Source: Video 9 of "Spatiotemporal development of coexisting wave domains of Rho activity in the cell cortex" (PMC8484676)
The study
The authors use a two-dimensional reaction-diffusion model of a Rho GTPase (active and inactive forms) with F-actin as a local inhibitor and with random noise. They compare simulated patterns with microscopy of the cortex of starfish oocytes and of frog (Xenopus laevis) cells.

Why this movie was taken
It places an experiment and a simulation side by side. Left panel: F-actin in the cortex of a wild-type frog oocyte, from images published earlier by Bement et al. (2015). Right panel: the model simulation, not a cell. Both are greyscale; the caption describes the movie as the distribution of F-actin, so brighter should mean more F-actin. The F-actin probe used on the left and the simulation parameters are not given in the text available. The part of the cortex shown is 100 x 100 µm. There is no printed clock or scale bar, and the frame interval is not stated (200 frames).

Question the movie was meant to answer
How is F-actin distributed over space and time in the frog oocyte cortex, and how does the simulation compare with it?

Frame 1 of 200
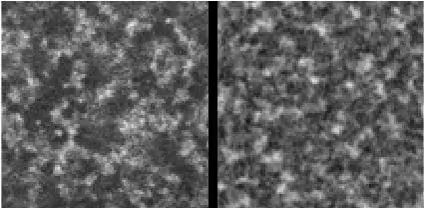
The cortex here is the thin actin layer under the oocyte's plasma membrane, seen face-on. In the circuit known from other work in frog and starfish cells, active Rho at the membrane promotes its own activation, probably through the GEF Ect2, and drives actin assembly through effectors such as formins. The new F-actin then helps switch Rho off, probably by recruiting a GAP. Fast self-activation with delayed inhibition makes the cortex excitable: a local Rho burst can leave a patch of F-actin that blocks re-firing until it disassembles. The movie asks whether this loop, plus random noise, is enough to reproduce the F-actin patterns of a wild-type oocyte. Rho itself is not shown.

At this moment the oocyte cortex holds F-actin in irregular patches and short, branching strands, some joined into clusters 10–20 µm across, around F-actin-poor areas of similar size. No coherent wavefront or spiral stands out, which would fit scattered, noise-triggered assembly, though one frame cannot separate growing patches from dying ones. The poor areas may be recovered and ready to fire, or simply not recently activated. The simulated F-actin is also patchy and disordered, but its spots are smaller and more evenly spread, with fewer large gaps.

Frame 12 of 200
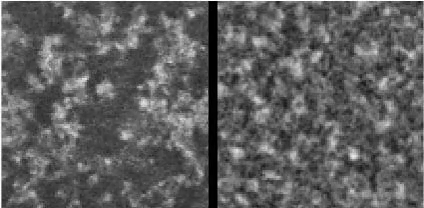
The oocyte cortex is assembling F-actin in some places while losing it in others, so its patches change shape and position within a few frames. The broad cluster beside the central clearing loses F-actin on its inner side, while actin builds up on its far side and along a new diagonal strand. That pairing suggests activity spreading into recovered cortex and leaving disassembly behind, as Rho excitability predicts, although Rho is not shown and no long wavefront has formed.

The weak F-actin between patches also thins out, enlarging the central poor area. One elongated patch there becomes compact and rounded by about frame 5, then stays in place. Disassembly at its ends could explain this, as could local contraction; the movie cannot separate them.

In the simulation, spots mostly appear and fade where they are, some lasting several frames, and no comparable large clearing opens. So far the model captures turnover better than this larger-scale organisation.

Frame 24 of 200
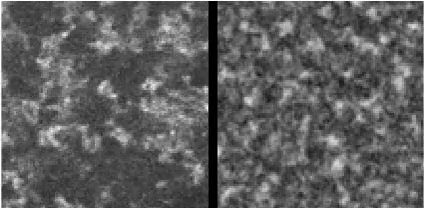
The oocyte cortex is now concentrating F-actin into narrower, curved bands. Below the left-hand cluster, F-actin fades from the cluster's middle and builds along its lower margin. By about frame 20 it forms an arc, which then sharpens into two hooked ends joined by a thin strand. The upper-left patch similarly keeps a bright outer edge with a fainter zone behind it. These look like short, broken wavefronts: Rho probably fires into recovered cortex at the edge while older F-actin disassembles behind. Rho is not shown, and cortical flow could also bend the strands.

The lower cortex loses most of its weak patches, and much of the right-hand diagonal strand disassembles, leaving its far end. The compact central patch outlasts many neighbours but extends along one side, so it is probably still turning over rather than inert.

In the simulation, one broad patch narrows into a slanted strand and several spots appear or fade. The model therefore makes short strands too, but still no comparable large clearing.

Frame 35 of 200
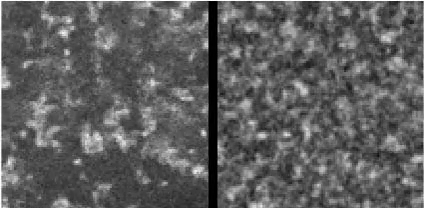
The oocyte cortex is disassembling its broad F-actin clusters while assembling compact patches and short curved strands beside them. The long-lived central patch fades by about frame 33 as F-actin grows from its lower extension into a hook, with a second strand forming across a small gap. So that patch was turning over, and the handover fits Rho firing in neighbouring, recovered cortex, though Rho is not shown and flow could contribute.

The earlier arc loses its joining strand. Its right end fills into a compact block, while F-actin builds above its left end. The large right-hand cluster dims through its middle but keeps a band along its lower margin, again like a broken wavefront. Small patches also appear in the lower clearing, so at least some of that F-actin-poor cortex can now assemble actin.

In the simulation, one slanted strand brightens, then shortens into a spot as neighbours fade. Its turnover remains local, without the oocyte's coordinated loss across whole clusters.

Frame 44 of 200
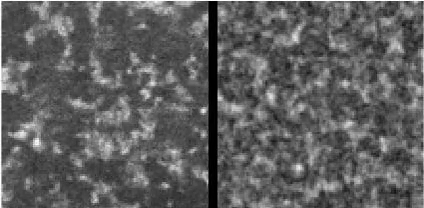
The oocyte cortex is reactivating F-actin-poor areas while its recent bright structures spread out and break up. The upper vertical strand extends downward from about frame 38 and then turns sideways, a short strand forms below it, and a branched network assembles to the right of centre. Assembly that advances from an existing end fits Rho firing next to older F-actin, although sliding of filaments could contribute and Rho is not shown.

The compact block loses its sharp outline and joins the neighbouring hook in a broader, weaker band by about frame 41, probably as assembly moves outward and older F-actin disassembles. The rounded upper patch fades nearly in place, and the right-hand diagonal band fragments. More small patches enter the lower clearing, strengthening the case that this cortex was recovering rather than permanently inactive.

In the simulation, a spot brightens and persists, and a short slanted strand appears as older spots fade, but nothing extends as far as the oocyte's strand.

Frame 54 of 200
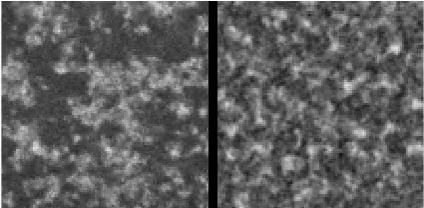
The oocyte cortex is filling the gaps between its strands with new F-actin, so separate structures merge into broad, fairly even sheets. From about frame 47, the sideways strand and the branched network to its right thicken and join, forming a band across much of the cortex by frame 54. The short strand below widens downward and fuses with its arched neighbour. Because the strands largely hold their positions while the space between them fills, local assembly explains this better than sliding. Rho is probably firing across neighbouring recovered cortex, though it is not shown.

The upper clearing stays F-actin-poor and its bordering vertical strand mostly disassembles, even as the band builds along its lower edge. With so little F-actin there, inhibition by F-actin alone does not readily explain the silence; Rho activity may simply not have reached threshold.

In the simulation, one compact spot spreads into a wider patch and a thin vertical strand forms, but no comparable band or clearing appears.

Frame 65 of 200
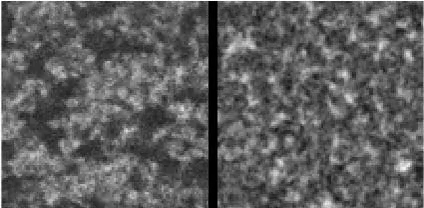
The oocyte cortex is carrying F-actin assembly into most of its remaining gaps, leaving a nearly continuous meshwork cut by narrow F-actin-poor channels. Every frame is displayed at the same average brightness, so this shows F-actin spread more evenly, not necessarily more in total. The upper clearing shrinks from both sides: actin spreads in mainly from above after about frame 58, while the central band edges upward, leaving only a thin strip. This supports the earlier suggestion that this cortex was excitable but had not reached threshold, with Rho probably firing there as neighbouring activity spread in. Rho is still not shown.

The whole F-actin pattern has also begun to slide slowly, about 0.13 µm per frame toward the lower cortex, by bulk cortical flow or specimen drift. The band's upper edge advances against that slide, so assembly explains it better than transport.

The lower patches also merge into a broad sheet, while several compact bright patches lose their prominence. Pockets beside the right-hand patch and along the left channel stay poor, so activation is not fully synchronous. If F-actin does inhibit Rho, such wide coverage should next limit firing, but broad loss is not yet visible.

In the simulation, a lower-right spot intensifies, a broad patch breaks up and two upper spots join, all still local.

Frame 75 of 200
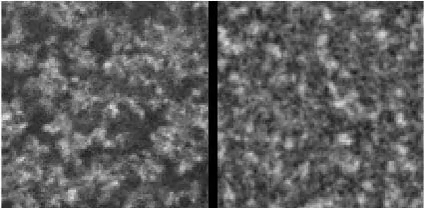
The oocyte cortex is now disassembling part of the F-actin sheet it had just built, the loss anticipated if dense F-actin limits Rho firing. The lower half of the central sheet thins from about frame 68, and the F-actin-poor pocket at its right widens into it. By frames 72–75 a zigzag strand remains along the lower margin, with a small compact patch above. Disassembly is probably outpacing new assembly there, though Rho is not shown and the strand could be either fresh assembly or surviving F-actin.

Meanwhile, F-actin builds in the upper part of the left channel as the neighbouring cluster extends downward, and the upper clearing shrinks to a small pocket. So recently poor cortex is assembling while recently covered cortex empties, which supports local, out-of-phase cycles over a synchronous pulse. The lower sheet also breaks into patches.

In the simulation, the intense lower-right spot fades and a small ring closes around a poor centre at about frames 67–71, then reduces to a bright spot on one side and a hook on the other. Several spots also line up into a long broken chain. The model can therefore make a rimmed pocket from reaction and diffusion alone, but no comparable sheet hollows out.

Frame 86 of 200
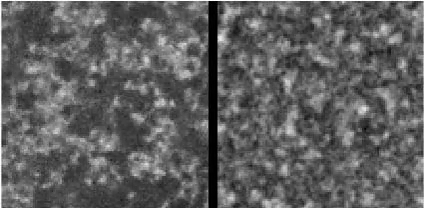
The oocyte cortex is extending its phase of F-actin loss from the lower central sheet to most of the middle, breaking the former cross-cortex band into separate territories. The pocket above the zigzag strand widens from about frame 79 and merges with thinning cortex above it, leaving a broad clearing by frames 84–86. The lower sheet also empties. Loss soon after wide coverage fits F-actin shutting off Rho while older filaments disassemble, though Rho is not shown.

Assembly continues elsewhere. The left channel largely fills as the clusters beside it join, and small patches brighten around the central clearing. On the right, F-actin collects around small, poor centres, one near the top and another in a lower patch whose centre later partly fills. Such rims could be short wavefronts around recovering cortex, but no sustained outward spread is clear.

In the simulation, the long chain breaks up and its largest organised structure appears: a small poor pocket opens beneath a bright spot from about frame 79, and by frame 86 F-actin forms two curved arcs on opposite sides of it, a broken ring roughly 20 µm across. This resembles the oocyte's rimmed pockets, though the poor areas inside it stay smaller than the oocyte's new clearing.

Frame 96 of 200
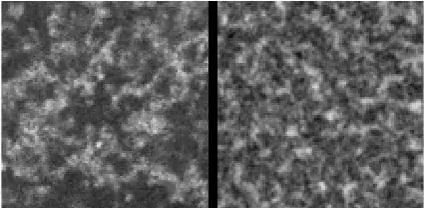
The oocyte cortex is shifting from broad patches to long, narrow F-actin strands, its closest approach yet to extended wavefronts. From about frame 91, assembly along the left margin of the central clearing links neighbouring clusters into a diagonal band tens of micrometres long. The separate patches above the clearing join into a second diagonal strand toward the upper right, while the cluster above it thins. Gain along edges with loss behind fits Rho firing into recovered cortex, but the strands move little beyond the slow slide of the whole pattern, so surviving F-actin or contraction could also produce them. Rho is not shown.

The lower rimmed patch hollows out, leaving a strand along its lower side and F-actin gathering above, so its earlier central filling did not last. The small patch inside the clearing grows into a compact cluster, and by frame 96 the left band begins to fragment.

In the simulation, the right-hand arc of the broken ring thins into a narrow curved strand by about frame 89, with poor cortex on its inner side, then fragments by frame 94 as a diagonal chain appears elsewhere. It is the model's most wavefront-like structure so far, but it lasts only about ten frames and does not clearly travel.

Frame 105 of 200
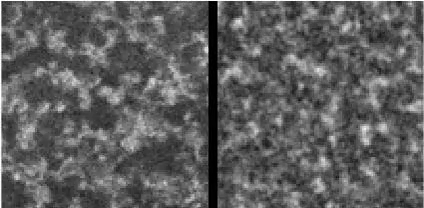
The oocyte cortex is breaking its long F-actin strands into short pieces and compact patches, so the near-wavefront organisation was brief. By frame 105 the left diagonal band is a row of separate spots. The strand above the central clearing loses its middle while F-actin thickens at both ends, with the near end growing into the clearing. That clearing shrinks, mostly from its upper and lower edges. The pieces stay close to the old strand, so local disassembly and new assembly explain this better than a travelling wave, although contraction could help compact them.

The cluster below the clearing dims and loses its sharp peak as a small neighbour toward its lower left brightens. Beyond that neighbour, the right-hand poor area widens into a broad clearing, while F-actin enters the formerly empty lower edge. This is again out-of-phase turnover, probably with Rho firing beside spent cortex, though Rho is not shown.

In the simulation, several spots fade while a compact one brightens on the right and the diagonal chain shortens and thickens. Both systems now lose strands to patches, but only the oocyte opens a large clearing.

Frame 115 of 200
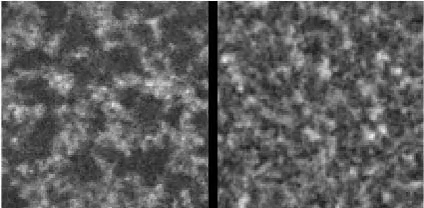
The oocyte cortex is trading one clearing for another, filling recently poor cortex while emptying ground next to it. The patch above the central clearing extends down its right side from about frame 108, and by frame 115 only a narrow slit is left. On that strand's other side, a small F-actin-poor pocket widens from about frame 110 toward the lower right, into a clearing some 20 µm long. Gain on one flank with loss on the other is what a short wavefront would do, with Rho probably firing into recovered cortex, though Rho is not shown. Transport contributes too: the whole pattern slides about 2 µm over this interval, partly toward the closing clearing. That is too little to account for a clearing this size, so most of the change is still assembly and disassembly.

Above the new clearing, the patches join into a bright horizontal band. F-actin fills the lower-left cortex weakly, while the left-hand clearing enlarges. The lower-right clearing persists, so poor areas do not all refill on one schedule.

In the simulation, the diagonal chain breaks down to a spot, a slanted strand forms at the left, and poor pockets open near the top, still smaller than the oocyte's clearings. The lower-right pair of spots persists.

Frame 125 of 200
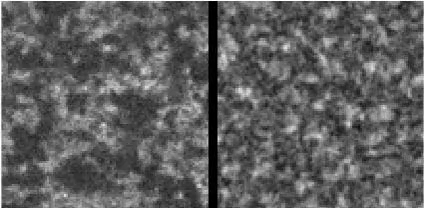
The oocyte cortex is joining neighbouring F-actin-poor areas into a larger clearing while assembling actin along their borders. The newest clearing extends downward as F-actin between it and the lower-right clearing thins, leaving a poor channel by frame 125. Beside this channel, a small hook grows down into the lower clearing, so at least part of that long-quiet cortex can still assemble actin.

On the clearing's right flank, scattered F-actin thickens into a broad territory, then an arc around a small poor pocket. The horizontal band above breaks into patches and shifts along its own length: its right end disassembles while its left end extends, moving its centre about 8 µm to the left between frames 116 and 125. The whole pattern slides less than 2 µm in that direction meanwhile, so assembly at one end and loss at the other must do most of it, as when Rho fires beside spent cortex. Rho is not shown.

Farther left, a compact cluster disperses and a diagonal strand borders an enlarging lower clearing.

In the simulation, the lower-right pair finally fades, the upper pockets fill and a thin diagonal strand forms; its poor areas remain small and separate.

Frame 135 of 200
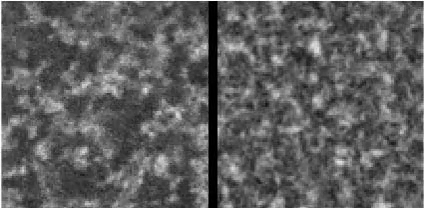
The oocyte cortex is merging two F-actin-poor areas in its middle while refilling part of the poor channel below them. The patch between the small left pocket and the central clearing fades nearly in place by about frame 133, leaving one wider gap. Below, a diagonal strand assembles across the channel from about frame 130, separating this gap from the lower-right clearing again. The channel was therefore only briefly quiet, and Rho probably fired there once the cortex recovered, though Rho is not shown.

The diagonal strand above the lower clearing also disassembles as two compact patches brighten nearby. On the right, the broad territory thins to a ragged arc and a rounded patch, by selective turnover or contraction. The horizontal band keeps its outline only by replacing its F-actin: it links with patches on its left while its right end fades to a detached remnant, and its centre moves about 14 µm left in ten frames. The ground it covered near frame 118 has lost most of its excess F-actin by now, so the band is a shifting zone of assembly, not a stable structure.

In the simulation, the thin diagonal strand fades, a compact spot brightens beside its former course and new spots appear at lower right, all still local.

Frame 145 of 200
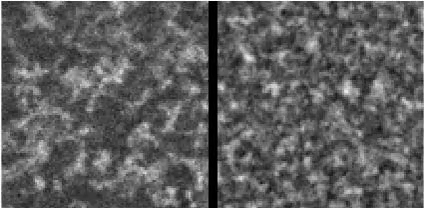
The oocyte cortex is growing thin F-actin strands into its merged central clearing while its weaker patches disassemble. From about frame 140 a narrow strand extends down from the horizontal band, and the small patch to the right of the band, left behind when the band shifted, lengthens into a second strand by frame 145. The band itself now shifts by only about 2 µm, so new assembly at its edge, probably from Rho firing into recovered cortex, explains the strand better than the band travelling, though filaments could be pulled inward. Rho is not shown.

The diffuse patch on the clearing's lower left fades nearly in place, so the clearing still enlarges on that side. Below it, a compact patch builds beside an older one. The rounded lower-right patch loses its outline and merges into the diagonal strand, as a poor pocket with a curved F-actin rim becomes distinct beyond it. The ragged arc splits into a patch and a short strand.

In the simulation, a slanted strand sharpens and two spots brighten. Small rings again form around poor centres, as near frames 67–71, one lasting from about frame 138 to 144. Rimmed pockets therefore recur in the model as they do in the oocyte.

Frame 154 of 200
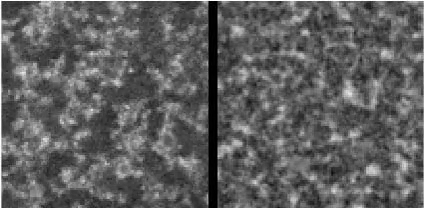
The oocyte cortex is pushing F-actin assembly into the right side of its central clearing while its long strands break into patches. The diagonal strand on that flank widens toward the clearing from about frame 147 and becomes a broad, rounded patch by frames 151–154, separated from the patch below by only a narrow poor channel. Its outer end thins, leaving a clearing above. Gain on the inner side with loss behind fits Rho firing into recovered cortex, though Rho is not shown and inward flow remains possible.

The whole oocyte field changes abruptly between frames 149 and 150, by about as much as four ordinary frames, so a short gap or refocusing may exaggerate the speed of these changes. The horizontal band, already fraying, breaks up from there on and its downward strand shortens to a compact patch. The lower compact patch disperses as a neighbouring strand forms a small ring, while the lower-right pocket loses its curved rim. These rims therefore remain short-lived, without clear outward spread.

In the simulation, the small rings break up, two persistent spots join into a V and a thin horizontal strand assembles; again, strands form without large clearings.

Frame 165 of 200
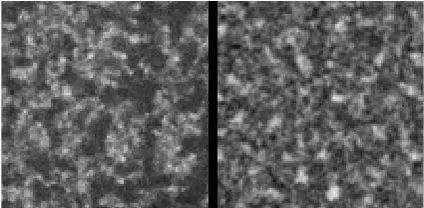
The oocyte cortex is spreading F-actin into broader, more even territories on both sides of its lower channel while the clearing above persists. On the right flank, the patch has a faint poor centre until about frame 161, then fills and merges with the lower-right patch. On the left, F-actin fills the gaps between clusters into a broad diagonal territory that narrows the channel. Filling between existing patches favours local assembly over sliding, with Rho probably firing in recovered cortex, though Rho is not shown.

The small lower ring breaks up as a clearing spreads around it, and F-actin thins above the central clearing, extending it upward. Gain and loss again run side by side.

In the simulation, the V breaks up: its left arm extends sideways, then shrinks to a compact spot several micrometres from the old peak by frame 165. A reaction-diffusion model can therefore hand activity to neighbouring cortex without flow, though this does not exclude flow in the oocyte. The horizontal strand fades and a thick slanted one forms, still without large clearings.

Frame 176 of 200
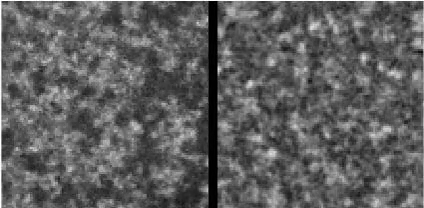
The oocyte cortex is spreading F-actin into a nearly continuous meshwork across its left two-thirds, as it did around frames 54–65, so broad coverage recurs. From about frame 169, weak F-actin fills the gaps between clusters, the left part of the central clearing and much of the cleared lower edge, while many bright strands soften. Filling at many sites at once favours scattered local assembly over a single advancing front, with Rho probably firing wherever cortex has recovered, though Rho is not shown.

The right side lags: the clearing's right part, the lower channel and the lower-right corner stay F-actin-poor, so coverage is still not synchronous. If dense F-actin inhibits Rho, loss should follow on the left, but it is not yet visible.

In the simulation, the bright lower-right spot dims as a small ring forms around a poor centre beside it by frame 171, then breaks up by frame 176. The thick slanted strand thins and several spots fade as one brightens at lower left, without comparable broad coverage.

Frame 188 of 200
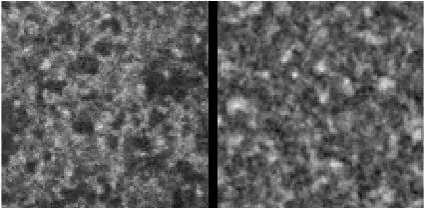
The oocyte cortex is evening out its F-actin into a fine, nearly continuous meshwork, now reaching the lagging right side. Actin fills the upper right and much of the lower channel, shrinking the right-hand clearing to one compact poor area. Brighter clusters lose their prominence as gaps fill, consistent with Rho firing at many recovered sites, though Rho is not shown.

The loss expected on the left has begun only locally. From about frame 182, small rounded pockets become distinct in the upper left, an older pocket below them sharpens, and the left edge thins. These may be spots where dense F-actin has shut Rho off and disassembly now leads, but some were already faintly poor, so incomplete filling could also explain them. No broad clearing has opened.

In the simulation, a slanted pair of spots fades as a compact peak builds about 5 µm away, another local handover without flow. Several other spots also brighten, so the model grows more punctate while the oocyte becomes more uniform.

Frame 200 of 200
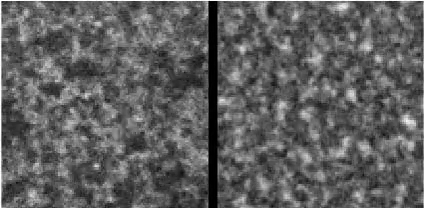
The oocyte cortex ends the movie still broadly covered by F-actin, with local filling and loss side by side. The right-hand clearing fills mainly from its inner side after about frame 192, leaving a smaller poor area at the outer edge. The rounded pocket left of centre also fills, probably as Rho fires in recovered cortex, though Rho is not shown. Meanwhile a diffuse poor area becomes clearer in the upper left, the larger pocket below it persists, and the lower cortex thins in places. That is patchy loss, not the broad clearing that followed the earlier sheet, so the movie ends before showing whether coverage and clearing repeat as a full cycle.

In the simulation, the bright left-hand peak fades as an upright patch assembles to its right and a compact spot intensifies near the right edge. The model therefore reproduces noisy local turnover and short strands, but over these 200 frames it never matches the oocyte's broad sheets and clearings.

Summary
The wild-type frog oocyte cortex behaves as an actin layer in constant, patchy turnover. In the circuit known from other work, Rho activates itself and drives actin assembly, and the new F-actin then locally shuts Rho off, with the GAP RGA-3/4 as the likely link (PMC9206115). Only F-actin is shown, so Rho firing is inferred, and the frame interval is unknown. Each frame is displayed at the same average brightness, so the movie reports where F-actin is, not how much there is in total.

The oocyte starts with irregular patches and short strands, which sharpen into arcs that look like broken wavefronts (frames 12–35). F-actin then fills the gaps, giving a broad band by frame 54 and near-continuous coverage by frame 65. The middle of that sheet disassembles by frame 86. Long strands form around frame 96 and break into patches by frame 105, and clearings then open, shift and refill until about frame 165. Broad coverage returns from frame 169 and persists, with only patchy loss, to frame 200. From about frame 50 the whole pattern also slides slowly, some 20 µm in all, by cortical flow or specimen drift.

The simulated F-actin turns over throughout as small spots, short strands and occasional rings and arcs, without any slide.

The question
The movie answers the question partly. Oocyte F-actin is patchy and dynamic: neighbouring regions gain and lose it out of phase (frames 75, 115), and the field alternates between clustered states with clearings (frames 1, 86, 105, 145) and broad meshwork (frames 65, 188–200). No long, sustained travelling wave is clear.

The simulation resembles this in its disorder, local turnover, short strands (frames 96, 135), small rings (frames 67–71, 138–144) and one broken ring about 20 µm across (frame 86). It lacks the larger scale: the widest F-actin-poor area measures about 12–24 µm across in the oocyte but only 8–12 µm in the simulation, whose overall texture hardly changes. Local timing is similar in kind. Once the slide is removed, a site in the oocyte is most often in the opposite state about 30 frames later and weakly repeats at about 60; in the simulation these are about 22 and 45 frames. Both cortices therefore tend to re-fire locally, as an activator with delayed inhibition would, but without Rho or a time scale the movie cannot show that the mechanism is the same.

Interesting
1. Broad coverage appears twice (frames 54–65 and 169–200), possibly a slow cortex-wide change in excitability. I am confident of the recurrence, but not that it is a cycle: two episodes are too few, and the abrupt change at frames 149–150 and growing image noise leave room for a focus or bleaching contribution to the second. Test: record longer, with Rho and F-actin reporters plus a membrane marker.

2. Some F-actin-poor cortex stays quiet, as in the upper clearing at frame 54, then fills as neighbouring actin spreads in. It may sit below the Rho threshold, perhaps short of Ect2, rather than being blocked by F-actin. Otherwise unmodified immature frog oocytes are normally quiescent, and become highly excitable when Ect2 and RGA-3/4 are added together (PMC9206115), so differences in GEF or GAP supply are plausible; this oocyte's stage is not given. Moderate confidence in the pattern, low in the cause. Test: recruit a Rho GEF optogenetically into clearings of different ages.

3. One band of F-actin looks persistent from about frame 115 to 149, but it survives by replacement: its right end disassembles while its left end extends, moving its centre about 24 µm between frames 116 and 140, much farther than the whole-field slide. It may be a slow, poorly organised wave running along the band, or a series of separate firings beside spent cortex. Sure of the displacement, unsure of the cause. Test: image active Rho with F-actin and ask whether Rho leads at the growing end; speckle tracking would separate flow from assembly.

